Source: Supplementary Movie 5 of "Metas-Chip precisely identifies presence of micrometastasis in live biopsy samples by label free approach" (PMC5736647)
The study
The authors build a chip on which single human umbilical vein endothelial cells (HUVECs) sit on microelectrodes. Unprocessed biopsy samples from breast cancer patients are placed above them, and the HUVECs are followed by electrical recording and live microscopy to test for metastatic cells.

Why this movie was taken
Lymph nodes contain many kinds of immune cell, so the authors filmed HUVECs together with different samples. Here the sample is a non-malignant lymph node; companion movies use white blood cells from a healthy donor and a malignant lymph node sample. This is optical time-lapse in a single panel. No fluorescent marker is described, and the meaning of the purple and yellow tones is not stated. A red arrow labelled "HUVECs" marks the endothelial cells in the first frame; other cells are not labelled. The bar at the top is a timeline with an orange marker, ending at 8:00. Its unit is not printed; hours are likely but unconfirmed. The frame interval is not given, and no scale bar is visible in the frames seen.

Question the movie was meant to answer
What happens to the shape, membrane and attachment of the HUVECs while they are with cells from a non-malignant lymph node?

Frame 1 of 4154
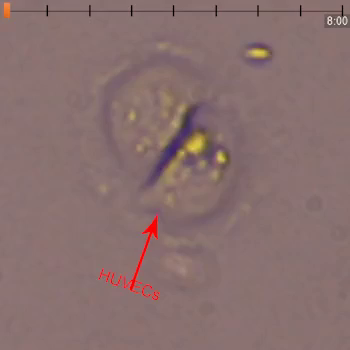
Two endothelial cells are pressed together along a straight shared border, and the movie asks whether they hold their shape and attachment beside cells from a non-malignant lymph node. HUVECs normally line a vein. Integrins anchor them to the substrate, VE-cadherin junctions join them to neighbours, and cortical actin balances spreading against contraction. In other work, metastatic cells can make endothelial cells retract or lose contact, whereas immune cells can bind endothelial ICAM-1 and VCAM-1 and crawl across or through without lasting damage. A benign node supplies mainly lymphocytes, with macrophages and dendritic cells, so this sample tests whether immune cells alone disturb the endothelium.

At the start, both HUVECs appear attached and intact: each has a smooth, rounded outer margin without blebs, and granules, probably vesicles or lipid droplets, lie inside. The sharp dark line between them marks their contact, where the membranes are probably steep; their mirrored shapes could mean recent division, but that is a guess. Two highly refractile bodies lie on or in one cell beside the contact. They may be vacuoles, debris or small sample cells, and this unlabelled image cannot decide. A compact oval body nearby and a fainter cell below the pair are also unidentified, so no immune contact can yet be claimed.

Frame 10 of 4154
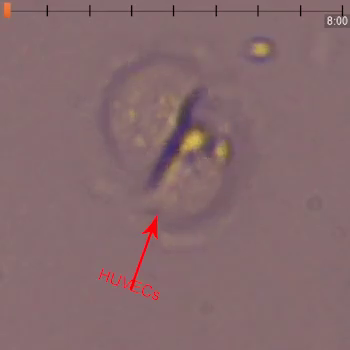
Both HUVECs stay spread and attached over this short interval, while the faint cell below them disappears. That cell was probably a loosely held or floating cell from the sample that drifted or crawled away. A well-spread endothelial cell held by integrins would be unlikely to leave so quickly, although loss of focus could also hide it. Its departure leaves no visible gap or retraction in the neighbouring HUVEC.

The endothelial pair keeps its rounded margins without blebs, and the dark contact now reaches slightly farther along its upper end. The two cells may be adjusting their shared edge through actin-driven membrane movement, but the softer, fainter granules suggest a focus change that could also explain this. The two refractile bodies remain beside the contact, so they are probably inside that HUVEC or firmly bound to it. The separate oval body becomes rounder and shifts a little, as a small, weakly attached cell or particle might when it turns; its identity remains open.

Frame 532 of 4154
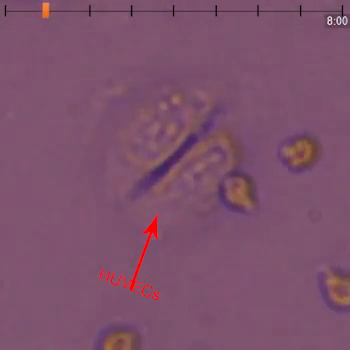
The refractile bodies within the lower HUVEC's outline enlarge, draw together and merge into one compact granular body, which then spreads; no cell is seen arriving to form it. The body bows the contact, gains a ring around a bright spot, probably a nucleus with a nucleolus, and flattens as the border straightens. A paler oval beside it in the same cell fades meanwhile. Most simply, the lower HUVEC's own thick body rounds up and respreads, and the early bulges could be vacuoles or short-lived blebs. A rounded cell already lying there, flattening into place, would look alike, and this view cannot separate them.

A round sample cell, probably a leukocyte, does reach the pair. It stays at the granular body's outer edge and forms a point facing away, perhaps a uropod. Other small cells are also present nearby, but their types remain unknown.

The contact turns and lengthens without an obvious gap, so junctions and actin probably absorb the load. The HUVECs' outer margins fade, consistent with thinner, wider spreading, though focus also changed; no lasting blebbing or detachment appears.

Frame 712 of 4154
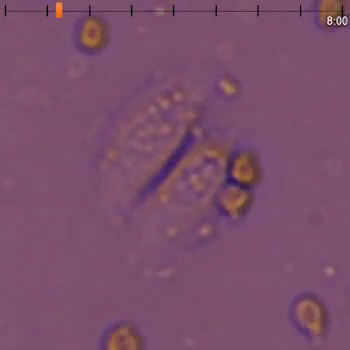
A second sample cell migrates to the lower HUVEC and docks beside the first, so two small cells, probably leukocytes, now hold its outer edge without visibly dislodging it. The newcomer crosses the gap quickly, then stays against its neighbour. This fits a crawling cell stopped by adhesion, perhaps integrin binding to endothelial ICAM-1 or to the other cell, though neither is tested here. The first cell keeps a point facing away from the HUVEC while staying put, as a polarised but anchored cell would. A free cell nearby wanders and swings its tail, so the sample contains motile cells.

The HUVECs remain flat and joined. Thin margins now show beyond their granular centres, supporting continued spreading, and the dark contact loses its upper end without a clear gap, probably as the membranes there flatten. The granular oval sits at the lower HUVEC's centre with thin cytoplasm around it and no separate cell emerges, so it is more likely this HUVEC's own thick body.

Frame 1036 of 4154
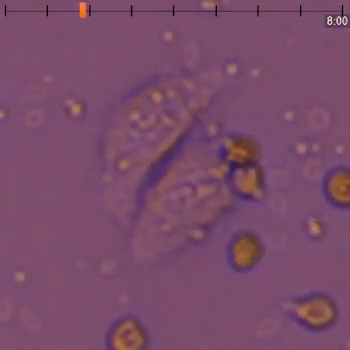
The lower HUVEC spreads and elongates despite the two cells holding its edge, so adhesion has not made it retract. Its flat margin now extends well beyond its granules, and it briefly sends a thin process past the docked pair before drawing it back; the upper HUVEC then extends its own tip. Such alternating protrusion probably reflects Rac-driven actin remodelling. The granular oval blends into this spreading cell, which again fits its own thick centre.

The contact first broadens, then bends. Uneven membrane height or a narrow separation could explain the dark band, so intact junctions cannot be confirmed, though the HUVECs stay closely paired.

The docked cells remain together while the pair swivels; one becomes rougher and the other keeps its outward point, suggesting active cortices on a lasting attachment. A third sample cell touches or nearly touches the pair, then moves on, so an encounter alone does not ensure capture. Neither HUVEC blebs or detaches.

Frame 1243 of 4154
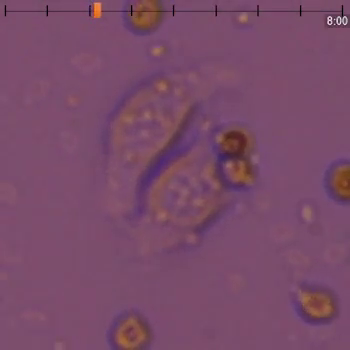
The HUVECs stay anchored while each gathers its thick, granular body into a smoother dome, leaving thin cytoplasm spread around it. The lower cell shows this best: its oval centre draws away from the contact and its elongated tip fades to a faint skirt that still reaches the old margin. Actomyosin tension around the nucleus, with adhesions still holding the edge, could produce this, although softer focus may exaggerate it. The dark band kinks, then smooths and widens as the bodies separate. It may be a valley of thin membrane rather than an open gap, but junctions remain unresolved.

The two docked cells keep their hold. The one nearer the upper HUVEC becomes rounder, smoother and darker late on, perhaps losing polarity, rising out of focus or beginning to die. The other keeps its outward point.

The third cell leaves quickly, while the free tailed cell swings its tail about a nearly fixed body and then back, as a motile but tethered leukocyte might. Neither HUVEC blebs or detaches.

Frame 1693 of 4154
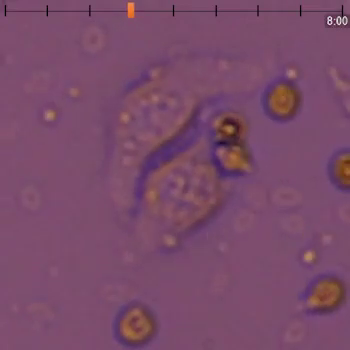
The upper HUVEC reaches outward with a broad, flat lamella that arches past the docked pair, while its granular centre stays in place. The extension grows gradually and remains, unlike the brief protrusions before, so actin polymerisation and new integrin adhesions are probably stabilising it. An endothelial cell that can still advance its edge shows no sign of being forced off by its neighbours. The lower HUVEC stays attached as a compact dome with a reduced skirt at its far end. The dark band kinks late and smooths again without steadily widening, so the bodies are not progressively separating.

The two docked cells hold on, but the rounder one turns into a sharp dark ring around a bright centre. Its neighbour keeps its point and texture, so a general focus shift is unlikely; the round cell has probably condensed or risen higher, and death remains unproven. Another round sample cell arrives and approaches the new lamella without clear contact. The tethered cell keeps swinging its tail.

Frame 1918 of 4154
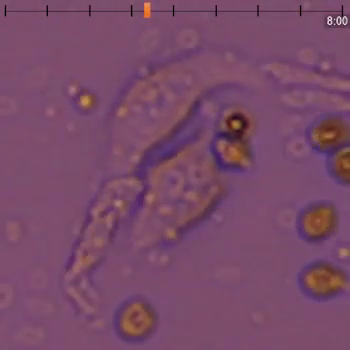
A flat, wrinkled cell passes straight across the endothelial pair without dislodging it. It comes over the upper HUVEC's outer margin, narrows to a thin strand over the granular body, reaches the dark band beside the docked cells and re-forms beyond the lower HUVEC about two minutes later, if the timeline is in hours. Both HUVECs and the docked pair look the same afterwards, so no lasting gap opens; whether it went above, between or below cannot be told. It moves roughly ten times faster than the cell that docked earlier. Neutrophils or dendritic cells could squeeze and stretch like this, but at such speed passive drift over the surface is also possible, and no marker identifies it.

A second, longer one nears the upper HUVEC's flank, then turns and lies along it, with one end at the dark band. It covers or displaces the thin margin there.

The upper HUVEC keeps its lamella but looks slightly more slender, while the lower one becomes more angular. Neither blebs or detaches. The round cell near the lamella crawls away uncaptured. The docked pair holds, one cell dark-ringed and nearly inert, its neighbour still pointed. The tethered cell swings its tail to the opposite side.

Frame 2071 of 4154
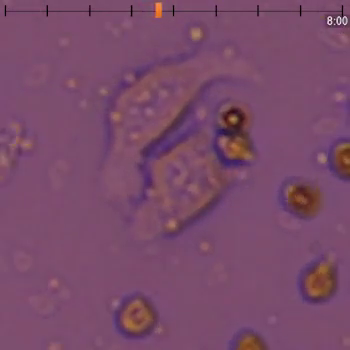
The upper HUVEC holds or re-forms its thin margin once the crawling cell leaves, so the visit caused no lasting retraction. The long, wrinkled cell moves off past the lower HUVEC's far tip, which one of its ends meets or overlaps, and the tip keeps its outline. A flat lamella then becomes clear on the upper cell's flank, reaching down alongside the lower HUVEC. It was probably either hidden beneath the visitor or regrown by actin polymerisation. The arched lamella on the other side persists, so this cell keeps adherent edges at both ends. The lower HUVEC stays compact and angular, and the dark band keeps its kink without steadily widening.

Among the sample cells, one round cell leaves its neighbour, lingers short of the docked pair, then moves away uncaptured. Another travels past the tethered tailed cell, touches or nearly touches it, and continues; the tailed cell swings its tail without leaving its place. Such brief encounters fit motile lymphocytes, though their identity is untested. The docked pair hardly changes, and neither HUVEC blebs or detaches.

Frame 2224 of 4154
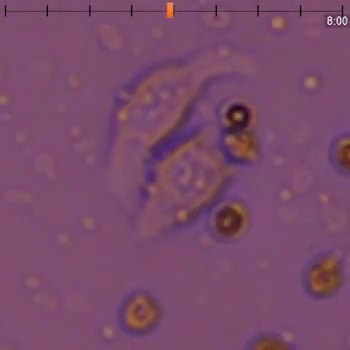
A motile sample cell, probably a lymphocyte, approaches the lower HUVEC and slows beside its outer margin, which stays in place. After lingering in the open, it moves toward the point of the docked pair, turns away without joining them, then travels along the endothelial flank and stays close there late on. A brighter cap often lies on its trailing side, perhaps a uropod. The slowing could mean integrins are engaging endothelial ICAM-1, but contact is not clear and a pause is equally possible.

The lower HUVEC's granular body draws back slightly from its far end, leaving thin cytoplasm that still reaches the old margin. This began before the visitor arrived, so it more likely reflects the cell's own actomyosin tension than an attack. The upper HUVEC keeps its slender lamella and its flat flank. The dark band broadens a little, but neither cell blebs or detaches.

A flat, wrinkled crawler passes quickly without approaching them, while the docked pair hardly changes.

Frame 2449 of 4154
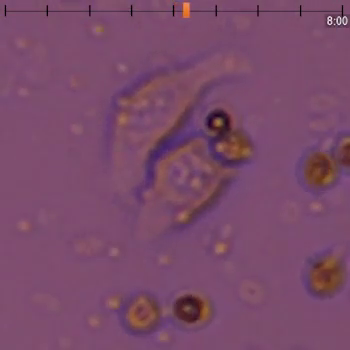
The visitor leaves the lower HUVEC without harming it, so any adhesion was brief. It slides a little way along the endothelial flank, pauses, then crawls steadily away and ends beside another sample cell. The margin it passed keeps its outline, with no retraction or blebbing.

The docked pair swivels inward, bringing the dark-ringed cell nearer the endothelial contact. That cell stays smooth and round, so it is probably carried by its textured neighbour, which shifts the same way and blunts its outward point late on, as a leukocyte remodelling its cortex might. HUVEC membrane movement could also pull them.

The dark band narrows and its kink smooths while the lower HUVEC's body becomes more angular toward its partner. The endothelial bodies are thus drawing closer or flattening, which argues against progressive separation, though junctions remain unresolved. The upper HUVEC keeps its lamella.

A newly arrived sample cell lingers beside another, advances toward the docked pair, then turns back short of contact.

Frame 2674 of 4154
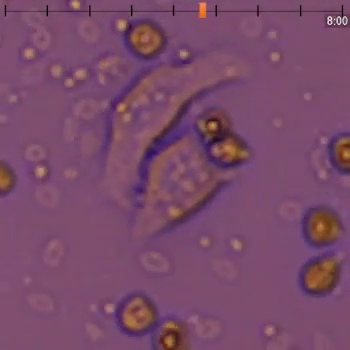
Both HUVECs stay spread and joined while sample cells come and go, so this stretch again shows tolerance rather than injury. The upper cell keeps its lamella and flank, and both look broader with a narrower dark band at the end. That change comes late, as small particles all around also sharpen, so refocusing may explain much of it. Neither cell blebs or detaches.

The dark-ringed docked cell drifts slightly toward its neighbour, then late on loses its heavy ring and shows a less uniform body. A free dark-ringed cell brightens too, after crawling up to its neighbour and then around and below it. A dark ring therefore need not mean death, and my earlier lean toward condensation or death is weakened; cell height and focus are likelier. The textured docked cell keeps its outward point.

A new round cell arrives outside the upper HUVEC, slows and edges closer without clear contact. Another, probably a lymphocyte, crawls toward the tethered tailed cell, stopping just short.

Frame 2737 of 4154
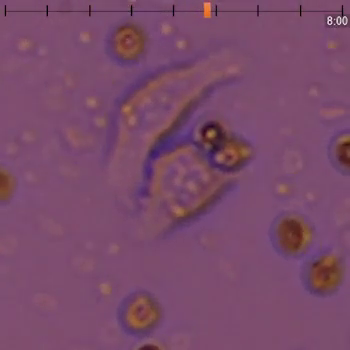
The HUVECs remain attached while the lower cell draws its granular body slightly away from its partner, probably through actomyosin tension over adhesions that still hold its edges. Its corner nearest the docked pair recedes and rounds, and the dark band broadens there. The upper cell keeps its lamella but looks slimmer. Particles throughout the field blur at the same time, so focus probably exaggerates both changes, reversing the late broadening I noted before. No blebbing or detachment appears.

The dark-ringed docked cell regains its heavy ring over the same interval, supporting a height or focus effect rather than progressive death. Its neighbour keeps its outward point.

One sample cell, probably a lymphocyte, now presses against the tethered tailed cell, then crawls off toward the HUVECs with a bright trailing edge, while the tailed cell stays put. The round cell outside the upper HUVEC retreats, then returns farther along without clear contact. Such brief, reversible encounters fit searching immune cells and leave the endothelium visibly unharmed.

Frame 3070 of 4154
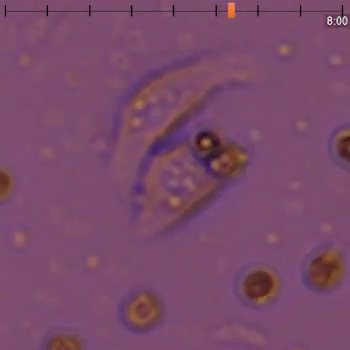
The endothelial pair stays attached while the lower HUVEC reshapes along its partner, probably through actomyosin tension at its outer side and actin-driven extension at its far end. Its outer margin draws inward and its body lengthens and slims, while the dark band narrows near the docked pair and reaches farther toward the far end. The upper HUVEC keeps its lamella, which extends and curves slightly farther around the docked cells. Some softening of detail comes from focus, but neither cell blebs, rounds up or separates from the other.

The docked pair slides inward together, so the two cells probably share an attachment carried by the moving HUVEC edge, though crawling remains possible.

The round cell outside the upper HUVEC lingers near its flank, then appears to crawl rapidly past both HUVECs and away. A flat, wrinkled cell follows a similar route close to the upper flank without displacing it. The cell that left the tethered tailed cell turns from the HUVECs and stops in the open, so its earlier heading was not a sustained approach.

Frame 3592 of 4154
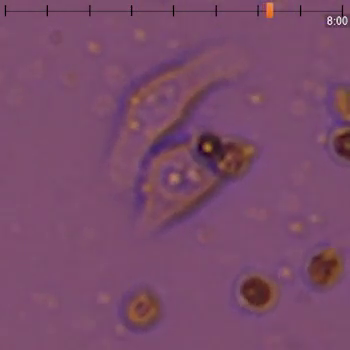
The upper HUVEC swings its lamella away from the docked pair and straightens it, probably by adding actin-rich adhesions on the outer side while releasing those nearer the pair. The swing comes early and persists, reversing the closer curve I described before. The lamella stays broad, so the cell is steering its edge rather than collapsing.

In the lower HUVEC, a bright granule moves from the body's far side toward its centre, perhaps a vesicle carried along microtubules. It ends in or over an oval that now looks like the nucleus, although nuclear rotation and focus remain possible. Some spots I called granules may therefore be nucleoli. The band between the HUVECs smooths, with no clear progressive separation.

The docked pair turns slightly and shifts outward late on, still attached, with the neighbour's point kept. Several sample cells stay almost in place in the open while others pass at a distance. Neither HUVEC blebs or detaches, even with the lasting attachment.

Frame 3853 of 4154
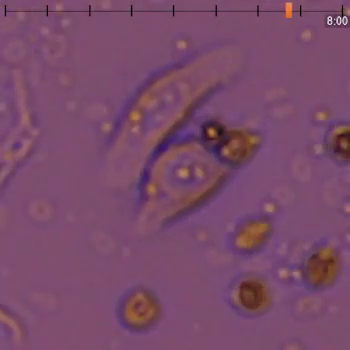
The HUVECs stay attached and draw their bodies closer together, even as another sample cell visits. The lower cell's nucleus and body shift toward its partner and the docked pair while its far tip stays put, probably through actomyosin pulling against adhesions that still hold. The dark band narrows, and the upper cell straightens while keeping its lamella. Two bright spots keep their spacing inside the moving oval, which supports a nucleus with nucleoli and weakens my vesicle-transport idea.

The docked pair slides the same way with its hold and point kept, probably carried by the HUVEC edge.

A crawling cell, probably a lymphocyte, leaves a rounded neighbour, elongates, and reaches or nearly reaches the docked pair. It then turns and moves away fast without being caught, another brief encounter.

Thin, flat processes appear on the far side of the upper HUVEC, followed by a broader spread cell. It could be a macrophage, a dendritic cell or another endothelial cell, and it does not reach the pair. Neither HUVEC blebs or detaches.

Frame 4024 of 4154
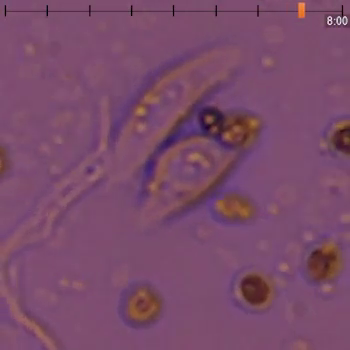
A third spread cell migrates up to the endothelial pair and stops at the upper HUVEC's near end, so my earlier remark that it does not reach them no longer holds. It advances quickly at first, then its nuclear region stalls while its forked front lies against or just beside the HUVEC, one arm along the flank. Its flat body and long tail suggest another endothelial cell or perhaps a macrophage or fibroblast. Contact inhibition or new adhesion could halt it, and the HUVEC does not retract.

A sample cell, probably a lymphocyte, turns and crawls to the lower HUVEC's outer margin, then lingers there without clear binding or visible damage.

The lower HUVEC's nucleus keeps shifting toward the docked pair, which slides the same way, again consistent with a shared pull from the HUVEC's cytoskeleton. The two nucleolar spots become a curved patch, probably through nuclear rotation or focus. The upper HUVEC slims slightly but keeps its lamella. Neither blebs or detaches.

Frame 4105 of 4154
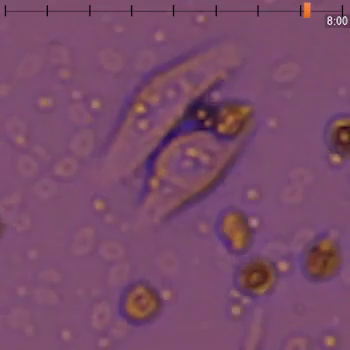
The third spread cell leaves the pair by moving past the lower HUVEC, so its halt at the upper cell was only a pause, not the stop I reported. It swings its front along the HUVECs' near ends, briefly overlaps the lower cell's far tip, then moves rapidly outward past the sample cells until only a thin process remains in view. It travels about six times faster than the sample cell that docked early on. A macrophage or dendritic cell fits that better than a crawling endothelial cell, but any cell that lost its grip and drifted could move so, and no marker tests this. The lower HUVEC keeps its tip, and the upper cell's thin near end remains spread once uncovered, so neither visibly retracts, blebs or detaches.

The probable lymphocyte turns and crawls off the lower HUVEC's margin, ending near a round cell, which fits reversible contact. The docked pair holds and shifts slightly toward the upper HUVEC.

Many pale oval bodies, perhaps red blood cells, sharpen together at the end as the dark-ringed cell loses its ring and nucleolar spots reappear. This indicates refocusing, not sudden cell arrival.

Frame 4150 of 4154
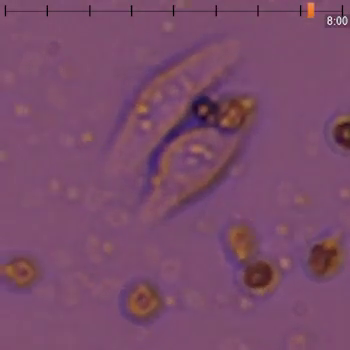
The HUVECs finish the movie attached, paired and free of blebs, so the non-malignant lymph node cells cause no visible loss of shape or attachment here. The lower cell's nucleus edges toward the docked pair, which shifts slightly toward the upper HUVEC, continuing the shared movement. Both HUVECs' thin near ends look a little shorter, but the pale bodies all around blur at the same time and the dark-ringed cell regains its ring, so defocus may hide the thinnest cytoplasm.

The probable lymphocyte keeps searching near its round neighbour: it pivots one way and back, then narrows toward that cell and touches or nearly touches it. Another sample cell crawls in and trails a point behind it, probably a uropod, far from the HUVECs. The third spread cell's last process leaves view early.

Overall, most visits were brief, while two cells stayed docked without dislodging their hosts. Unlabelled images of one pair cannot show whether junctions stayed sealed.

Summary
Times are marker readings, probably hours. The HUVECs hold the surface with integrins, while actin protrusion and actomyosin tension set their shape. At 0:00 the two cells are rounded and pressed together. In the first 0:35 refractile bodies in the lower cell merge into a granular body that spreads out. Small sample cells, probably lymphocytes, arrive meanwhile: one docks on the lower HUVEC by about 0:20, a second by 1:05, and both stay to the end. Near 2:10 the granular endothelial bodies gather above thin, anchored margins. The upper cell extends a lasting lamella, clear by 3:00. Near 3:10 a flat, wrinkled cell crosses the whole pair in about two minutes. By 3:55 a probable lymphocyte lingers at the lower cell's edge, then leaves. By 6:15 the lamella has straightened and both cells are longer and slimmer. Around 6:45 a third spread cell reaches the pair; near 7:05 it passes over or under the lower cell's tip and leaves. By 7:15 the lower HUVEC's nucleus and the docked pair have shifted together, and the two HUVECs lie parallel as spindles.

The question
The HUVECs changed shape but stayed attached beside the non-malignant lymph node cells. They went from rounded (frame 1) to spread (1036, 1243) to elongated (3592, 4150), without collapse or lifting off. No blebbing appeared once they had spread; the early refractile bulges (before about frame 140) could be vacuoles or short-lived blebs. The docked cells (712 to 4150), the crossing cell (1779 to 1800) and other visitors (1918, 2224, 4105) did not dislodge them.

The movie answers partly: clearly for gross shape and attachment, weakly for the membrane. In the companion malignant-node movie an HUVEC blebs and retracts within minutes near 4:40, so similar imaging can reveal that response. The dark band never widened progressively, but the image cannot show whether junctions were sealed, and focus changes hide thin margins. This is one pair, so the remodelling cannot be credited to the sample, and harmlessness cannot be generalised.

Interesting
1. Two sample cells stay docked while others leave, and late on they and the lower HUVEC's nucleus move about three to five times farther than stationary neighbours (3592 to 4150). This could mean selective adhesion to a moving endothelial cortex. Lasting attachment is nearly certain; the mechanism is a guess. Immune-marker staining, actin imaging and ICAM-1 or VCAM-1 blockade would test it.

2. The HUVECs begin as mirrored domes and end as parallel spindles. They might be daughters respreading after division, or cells responding to immune cytokines. HUVECs in the companion movie with healthy white blood cells are also slender, so the shape is not special to this sample. The shape change is certain; the cause is not. Imaging from before division, with no-sample controls and cytokine blockade, would separate these.

3. A wrinkled cell crosses both HUVECs (1779 to 1800), and a large spread cell later crosses the lower tip (4061 to 4082), both far faster than the lymphocyte-like cells and neither leaving a visible mark. They could be fast leukocytes such as neutrophils or dendritic cells, or poorly attached cells carried by the medium. The passages are certain; identity and height are not. CD66b, CD11c and CD31 labelling with confocal imaging would identify them and show whether they passed above, between or below the HUVECs.

